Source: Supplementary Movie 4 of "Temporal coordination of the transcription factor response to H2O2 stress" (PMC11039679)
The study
The authors add hydrogen peroxide (H2O2) to cultured human cells and use immunofluorescence and live imaging of single cells to ask which stress-responsive transcription factors become active, at what dose and at what time.

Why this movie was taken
It is one of four example movies in a dose series (50, 80, 100 and 300 µM H2O2, each given as one bolus); this one is 300 µM. The cells are MCF7 human breast cancer cells. Left panel, labelled FOXO1: FOXO1-mVenus, tagged at its endogenous locus; FOXO1 can move between cytoplasm and nucleus, and the authors score its activity as the nuclear fraction. Right panel, labelled p53: p53-mCherry, an added reporter, scored by its level in the nucleus. Both panels show the same field in greyscale. The line also carries an H2B-ECFP nuclear marker, not shown here. Images were taken every 20 min for 24 h; the printed clock runs from 00:00:00 to 24:00:00, and H2O2 was added at the 20-minute timepoint. No scale bar is given.

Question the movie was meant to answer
After a 300 µM bolus of H2O2, do the location of FOXO1, the level of p53 and the state of the cells change over 24 h, and if so when?

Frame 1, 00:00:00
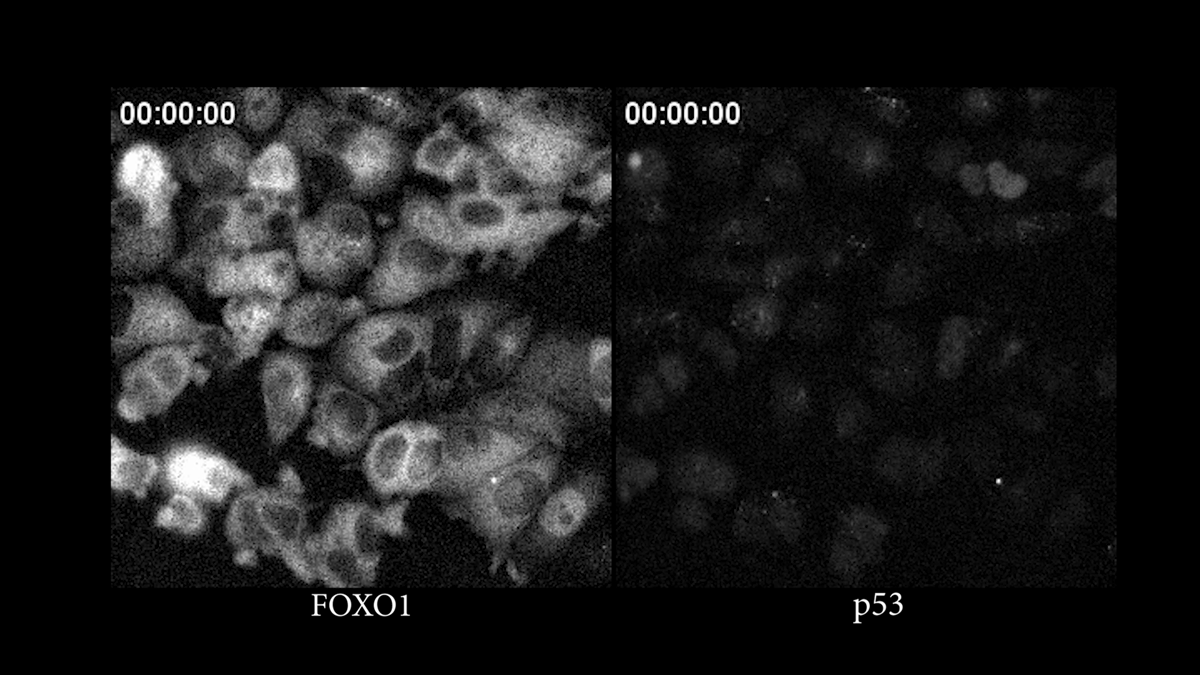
These MCF7 cells, an adherent breast cancer line with wild-type p53, carry two stress-responsive transcription factors that are restrained in different ways. From other work, growth-factor signalling through PI3K and AKT phosphorylates FOXO1, and 14-3-3 proteins then hold it in the cytoplasm; stress kinases or loss of AKT activity can send it into the nucleus within minutes, with no new synthesis. p53 is made continuously but MDM2 marks it for degradation, so it builds up over hours when damage kinases such as ATM block that turnover. The H2O2 bolus, still 20 minutes away, can oxidise signalling proteins and damage DNA, so it could engage either factor; peroxiredoxins and catalase will work to clear it.

At this baseline, both factors are mostly off. FOXO1-mVenus fills the cytoplasm and leaves darker nuclei in many flat, spread cells, as expected if AKT is active. Total FOXO1 varies between cells, and in the brightest, thicker ones the nucleus cannot be distinguished. p53-mCherry is faint in most nuclei, but a few, including a pair near the top, are already higher, perhaps from spontaneous damage or stronger reporter expression. The cells form attached clusters with gaps between them and show no widespread death.

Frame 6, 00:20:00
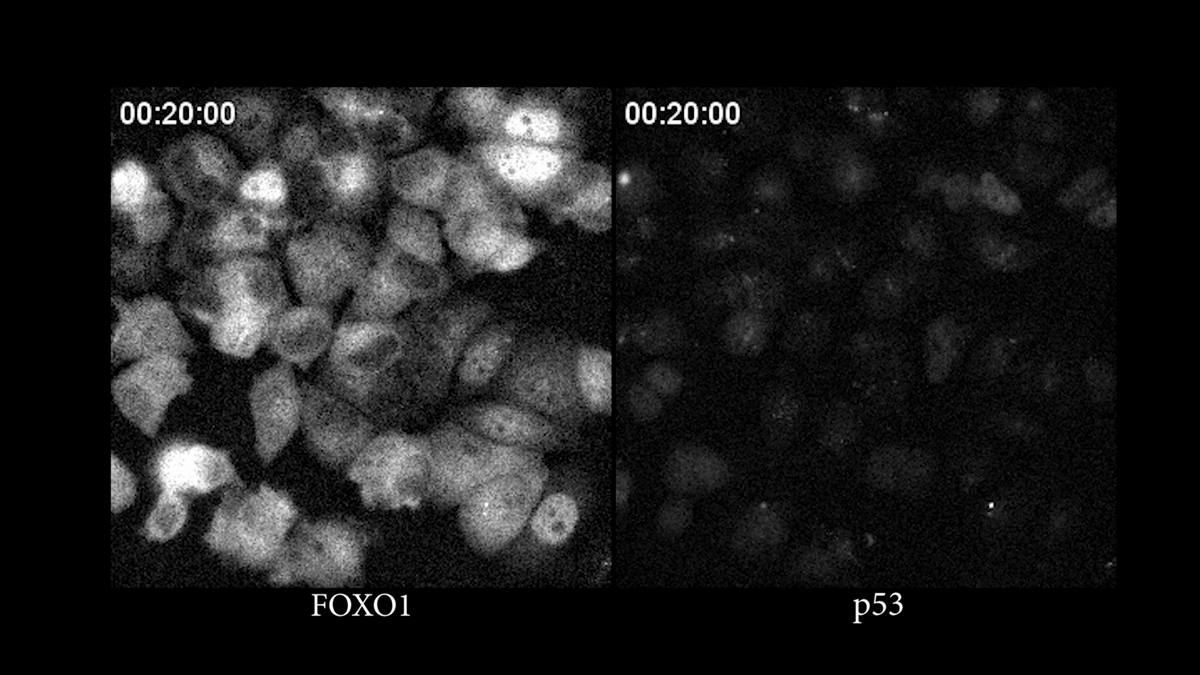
FOXO1 is already redistributing into nuclei, while p53 has not responded. In several cells along the upper and right sides of the field, FOXO1-mVenus is now concentrated in nuclei, where the excluded nucleoli stand out as dark spots. In many others the dark nucleus has faded into an even signal across the cell, suggesting partial entry. The response is uneven: a central cell still keeps FOXO1 out of its nucleus, and one lower-right cell had nuclear FOXO1 beforehand.

Such speed fits import of existing protein rather than synthesis, but the trigger need not be severe stress. In the lower-dose movies of this series, the first frame after the addition shows the same even FOXO1, smoother outlines and softer detail, even at 50 µM. This step is therefore probably a shared effect of the addition itself (handling, a brief drop in AKT activity, some focus shift) or of very little peroxide. Those movies show it one frame later, at 00:40, so here the bolus probably preceded this image.

p53-mCherry stays near baseline, as expected if stabilisation takes longer. Several cells have smoother, more angular outlines, but the clusters remain attached.

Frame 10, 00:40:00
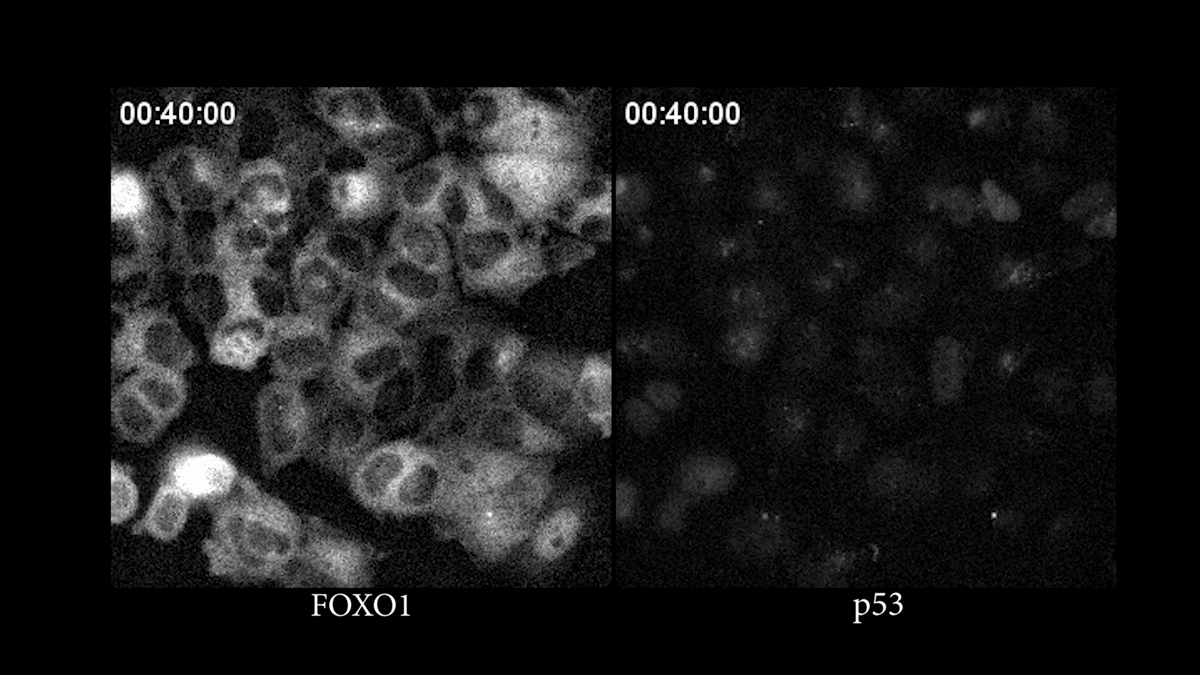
FOXO1 has moved back out of most nuclei, so the entry seen one time point earlier was a brief pulse. Across the clusters, FOXO1-mVenus now rings sharply dark nuclei, including some right of centre where it was nuclear at 00:20. Exclusion looks stronger than at baseline, although sharper focus may contribute. The reversal is incomplete: the bright upper-right pair has lost its strong nuclear enrichment but shows no clear exclusion, and the lower-right cell still holds nuclear FOXO1.

Reversal within 20 minutes fits renewed phosphorylation and export. From other work, H2O2 oxidises and inactivates PTEN, which raises PI3K-AKT signalling (PMC11047460); that could be what pushes FOXO1 out here. The 50 µM movie of this series shows a similar one-frame pulse and reversal, so neither step is specific to this dose, and recovery from handling explains it about as well.

p53-mCherry shows no general nuclear rise. Cells stay attached, and their angular outlines have softened, so that shape change also looks transient.

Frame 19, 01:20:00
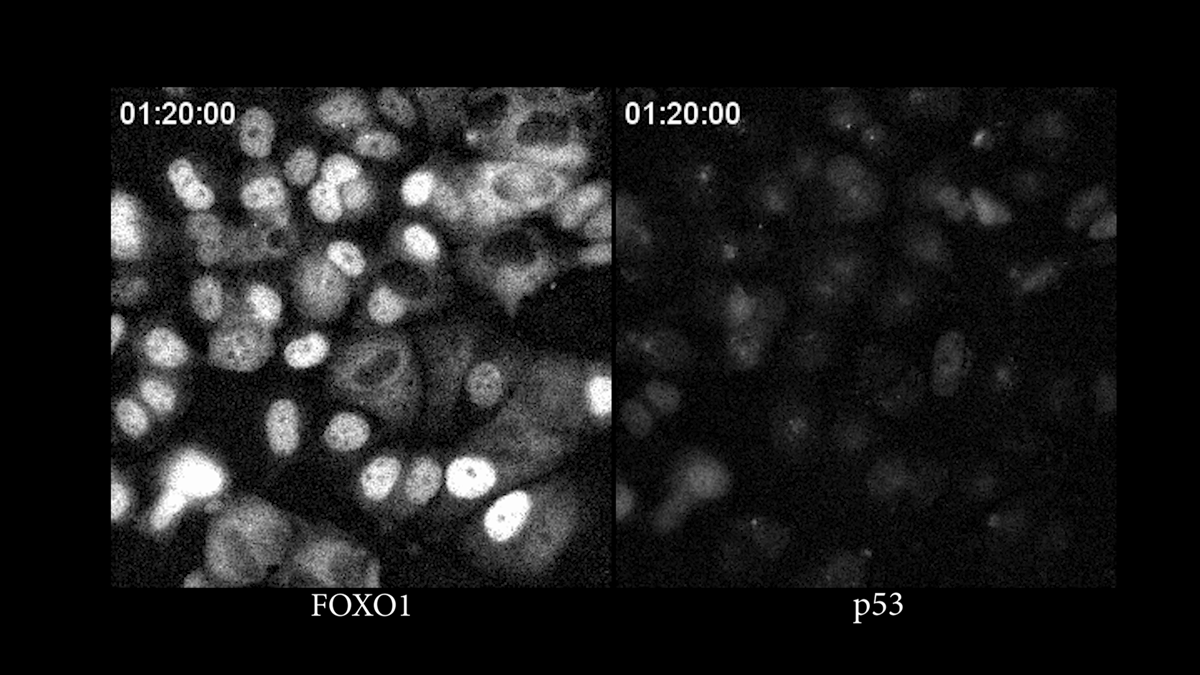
FOXO1 now moves into the nucleus in most cells, far more completely than in the 00:20 pulse. By 01:00 many dark nuclei had filled in and a few were enriched; by 01:20 FOXO1-mVenus is packed into sharply outlined nuclei with dark nucleoli, while the surrounding cytoplasm has largely emptied. Relocating existing protein into a smaller volume can explain the brighter nuclei without synthesis. Each cell switches on its own schedule: the left-hand pair still excluded FOXO1 at 01:00 and is fully nuclear 20 minutes later, while a central cell and several at upper right still exclude it.

Import now outpaces export, probably because AKT control has failed or JNK/MST1 signalling overrides it; oxidised import or export factors could also contribute. The exclusion at 00:40 was therefore only an interlude, not a return to the resting state.

p53-mCherry stays near baseline, so FOXO1 entry does not await p53 accumulation. Most cells remain in place, with no widespread detachment.

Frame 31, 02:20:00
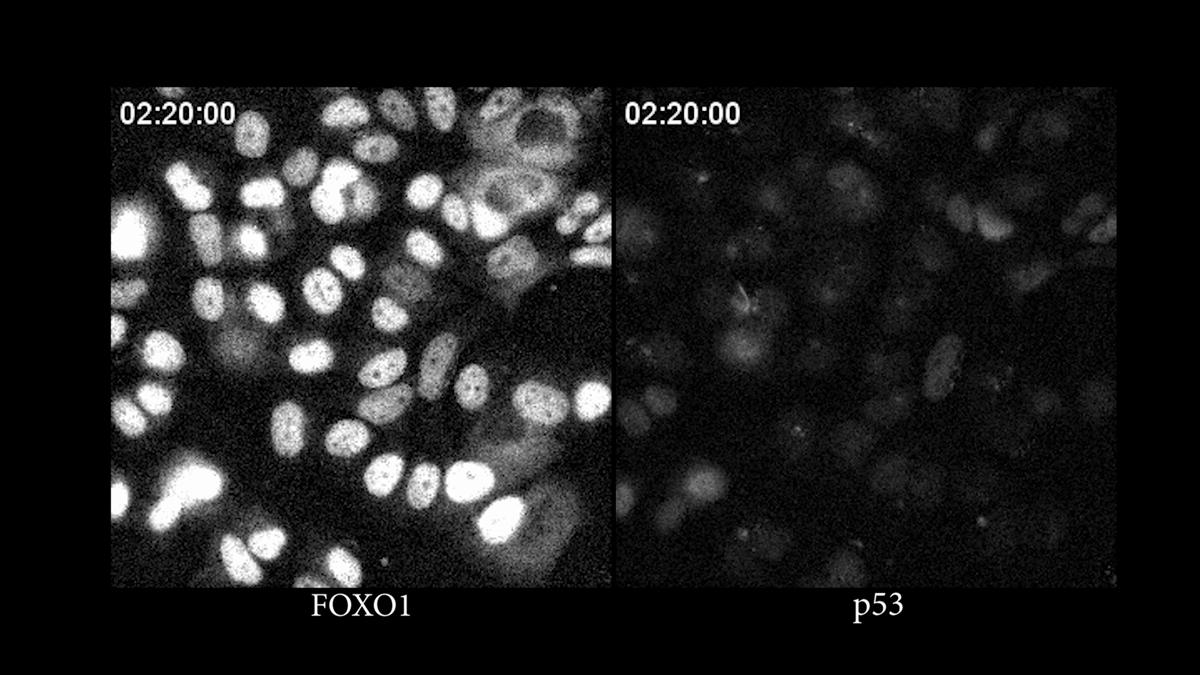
FOXO1 nuclear entry has gone from widespread to nearly universal, and it is holding. The late responders seem to pass through the same steps: in the angular cell at upper right, FOXO1 is excluded at 01:20, even across the cell at 01:40, and nuclear by 02:00. The central "holdout" in my last note resolves into two adjacent nuclei, both filled by 02:00. Cells that had already switched stay nuclear through 02:20, unlike in the brief 00:20 pulse, so import is persistently favoured or export is blocked. Two cells at upper right and one at lower right still exclude FOXO1. The cell at the lower-right edge goes against the trend: it began with nuclear FOXO1 but has held it evenly across the cell since 01:20. These cells may have cleared peroxide better or kept AKT active.

p53-mCherry still shows no general nuclear rise two hours after the bolus. At this dose, severe oxidation may be delaying its accumulation, but this movie cannot test that. One left-of-centre cell blurs and fades in FOXO1 after 01:40, probably by rounding up out of focus; death is not established. Its neighbours remain in place.

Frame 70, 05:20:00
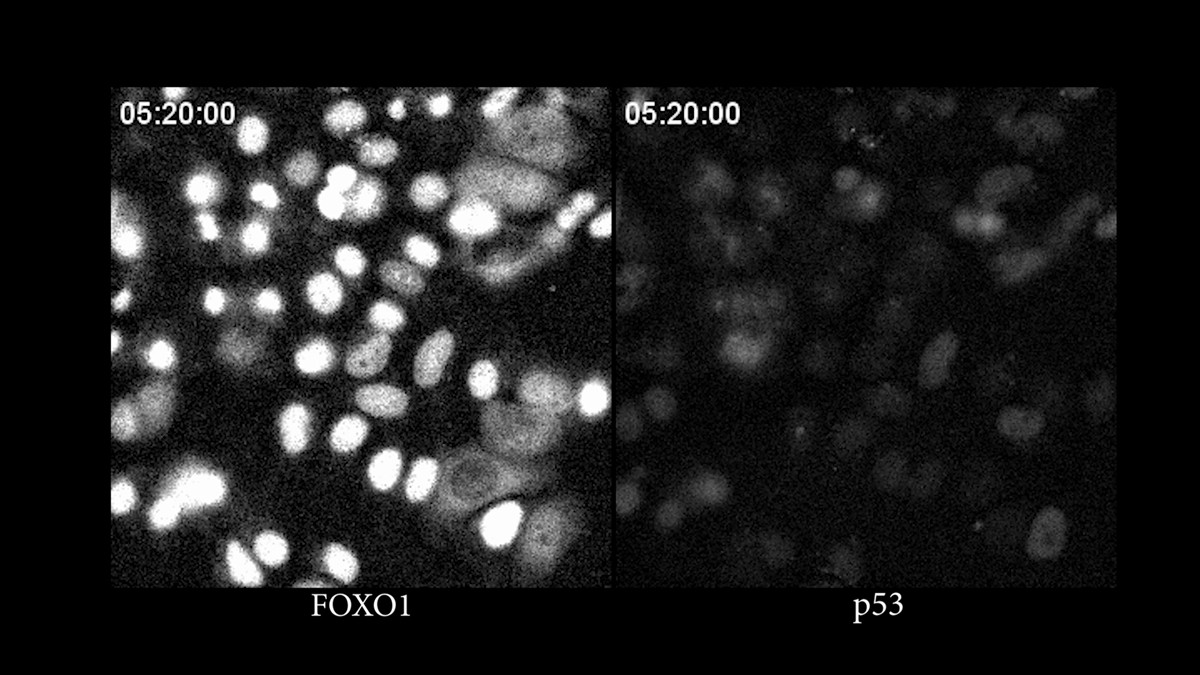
Two cell fates are separating. In most cells FOXO1 stays locked in the nucleus and p53 does not rise, while p53 begins to accumulate in a few cells outside that locked state. At lower right, a cell that excludes FOXO1 gains nuclear p53 from about 03:40. Its neighbour at the edge, with even FOXO1, gains p53 from about 03:20 and nearly doubles it by 05:00, yet its FOXO1 becomes mildly nuclear from about 04:00. The large upper-right cells rise modestly, and two of them lose FOXO1 exclusion by 05:20. So p53 accumulates whether FOXO1 is excluded, even or mildly nuclear, and only full locking goes with no rise.

Nuclear FOXO1 remains reversible: one upper-right cell goes from nuclear to even by 02:40 and excluded by 04:00, a bright lower-right nucleus empties between 04:40 and 05:20, and the left-edge pair begins to dim at 05:00. These cells have probably cleared enough peroxide to restore AKT signalling and p53 production, which persistent oxidation may suppress elsewhere, so low p53 there need not mean little damage.

FOXO1-locked nuclei start to shrink abruptly, first at left. Of 25 followed from 03:00, none had lost 30% of its area by 04:40, but 7 of 24 had by 05:20. This suggests serious injury, but death is not yet established.

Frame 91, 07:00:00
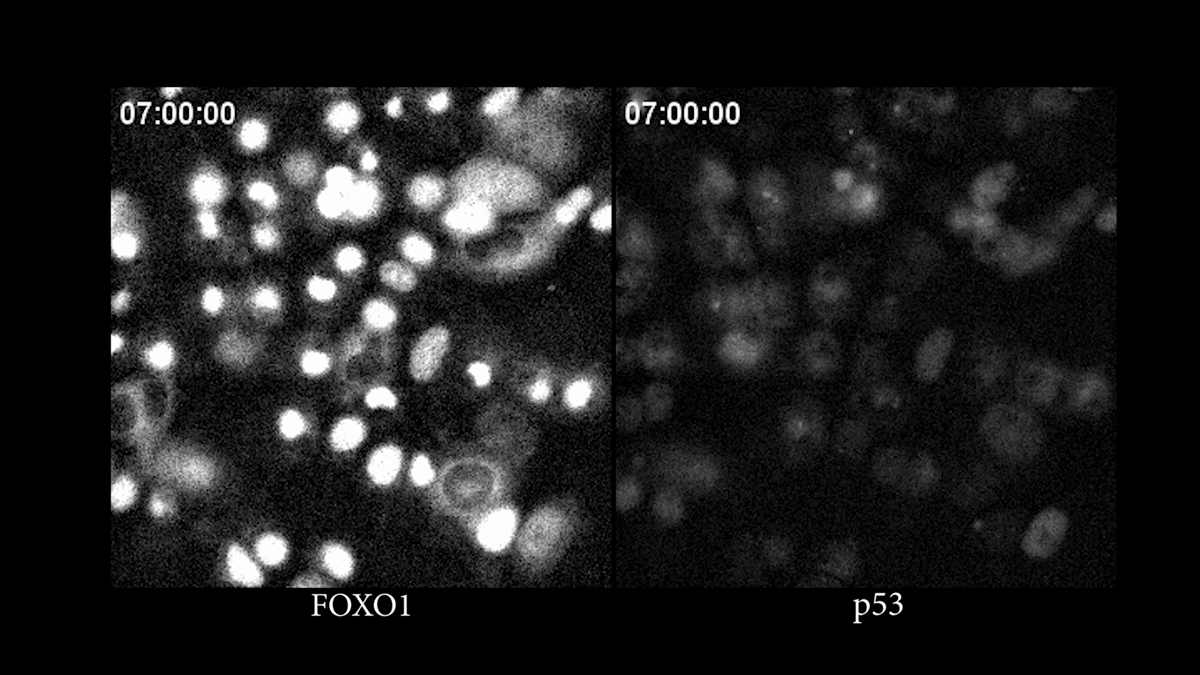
Many FOXO1-locked cells are probably dying, and their nuclei collapse one at a time. Oval FOXO1-mVenus nuclei hold their size, then shrink to compact bright bodies within one or two time points: one near the centre by 05:40, another below it by 06:20, and a nearby oval one that ends up notched by 07:00. By then 12 of 22 followed nuclei have lost at least 30% of their area. This resembles pyknosis, and compaction alone can brighten FOXO1. The movie cannot distinguish apoptosis from necrosis.

A minority export FOXO1: the left-edge pair develops clear exclusion by 06:00, and a central nucleus with visible nucleoli empties between 05:20 and 06:00. Neither shows a p53 rise. Conversely, p53 keeps rising in two cells that do not exclude FOXO1: the lower-right edge cell, whose FOXO1 is now about 1.5 times brighter in the nucleus than around it, and a large upper-right cell with even FOXO1. FOXO1 exit is therefore neither sufficient nor necessary for p53 to rise.

The cell above the edge cell loses its distinct p53 nucleus by 06:00 and becomes blurred. Around several collapsed nuclei, p53-channel signal becomes broad and cell-wide. This suggests leaked reporter or autofluorescence, since oxidation products can fluoresce in the red (PMC7221974), rather than p53 activation.

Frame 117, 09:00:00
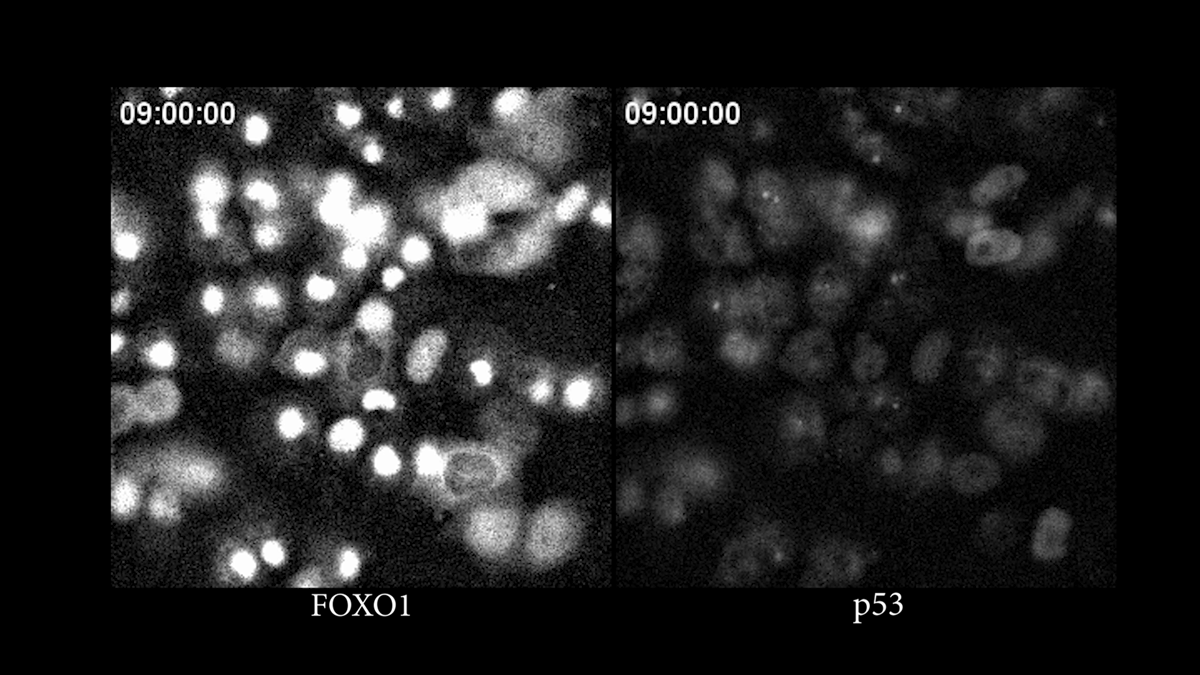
A small surviving group builds up p53, while death continues around it. Two upper-right cells now have distinct p53-mCherry nuclei: one, with even FOXO1, levels off by about 08:00, while the angular FOXO1-excluding cell sharpens from 07:20 to 07:40. The central cell that exported FOXO1 by 06:00 shows weak nuclear p53 from about 08:00, in a nucleus that looks lobed by 08:40, and the FOXO1-ringed lower-right cell also begins to rise. In these last two, export came first. They have probably regained enough redox balance and translation to make p53, which DNA-damage signalling then protects from MDM2. The order is not general: the lower-right edge cell reaches its p53 plateau with FOXO1 still nuclear. The central oval nucleus also holds both factors, but its p53 has not changed since about 01:20, so it is not a responder.

Recovery of FOXO1 export does not guarantee stability. The left-edge pair still excludes FOXO1 at about 08:00, then rounds up with FOXO1 spread evenly by 09:00; p53 in one of its nuclei brightens sharply at 08:40, perhaps by compaction. Other nuclei still collapse, including an oval one above centre between 07:00 and 07:20. At lower right, a full-sized locked nucleus spreads its FOXO1 outward from 08:20, through renewed export, a leaky envelope or rounding.

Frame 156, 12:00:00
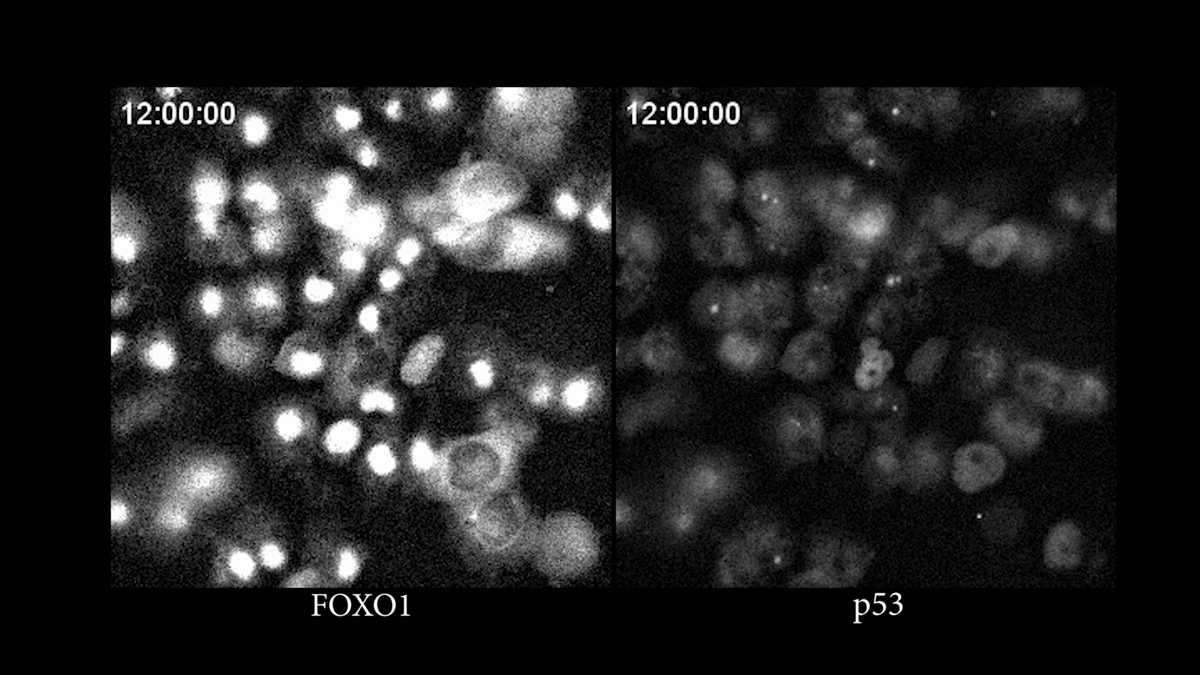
P53 now rises strongly in a few cells, while injured neighbours continue to die. The FOXO1-excluding central cell gains the clearest nuclear p53-mCherry, which roughly doubles after 09:20 in its lobed nucleus. Sustained FOXO1 exclusion argues against a ruptured envelope, so this is probably a distorted nucleus, though early fragmentation remains possible. The FOXO1-ringed lower-right cell also gains p53, consistent with DNA-damage signalling now outpacing MDM2.

Just below it, the cell whose locked nucleus released FOXO1 after 08:00 excludes it by 10:20, so that spread was export recovering rather than rupture, yet its p53 stays faint. Export, which uses existing FOXO1, probably recovers before p53 accumulation or without it.

p53 is not kept everywhere: the upper-right cell with even FOXO1 loses its nuclear p53 gradually between 09:00 and 10:40, which fits degradation better than sudden defocus, while its angular partner climbs further and is still strongly positive at 12:00. The lower-right edge cell holds its p53 as it rounds and its FOXO1 becomes even, by about 11:00. Two centrally located FOXO1-locked nuclei collapse between 09:20 and 10:00. The rounded left-edge pair loses most FOXO1 by 09:40, supporting lysis or detachment.

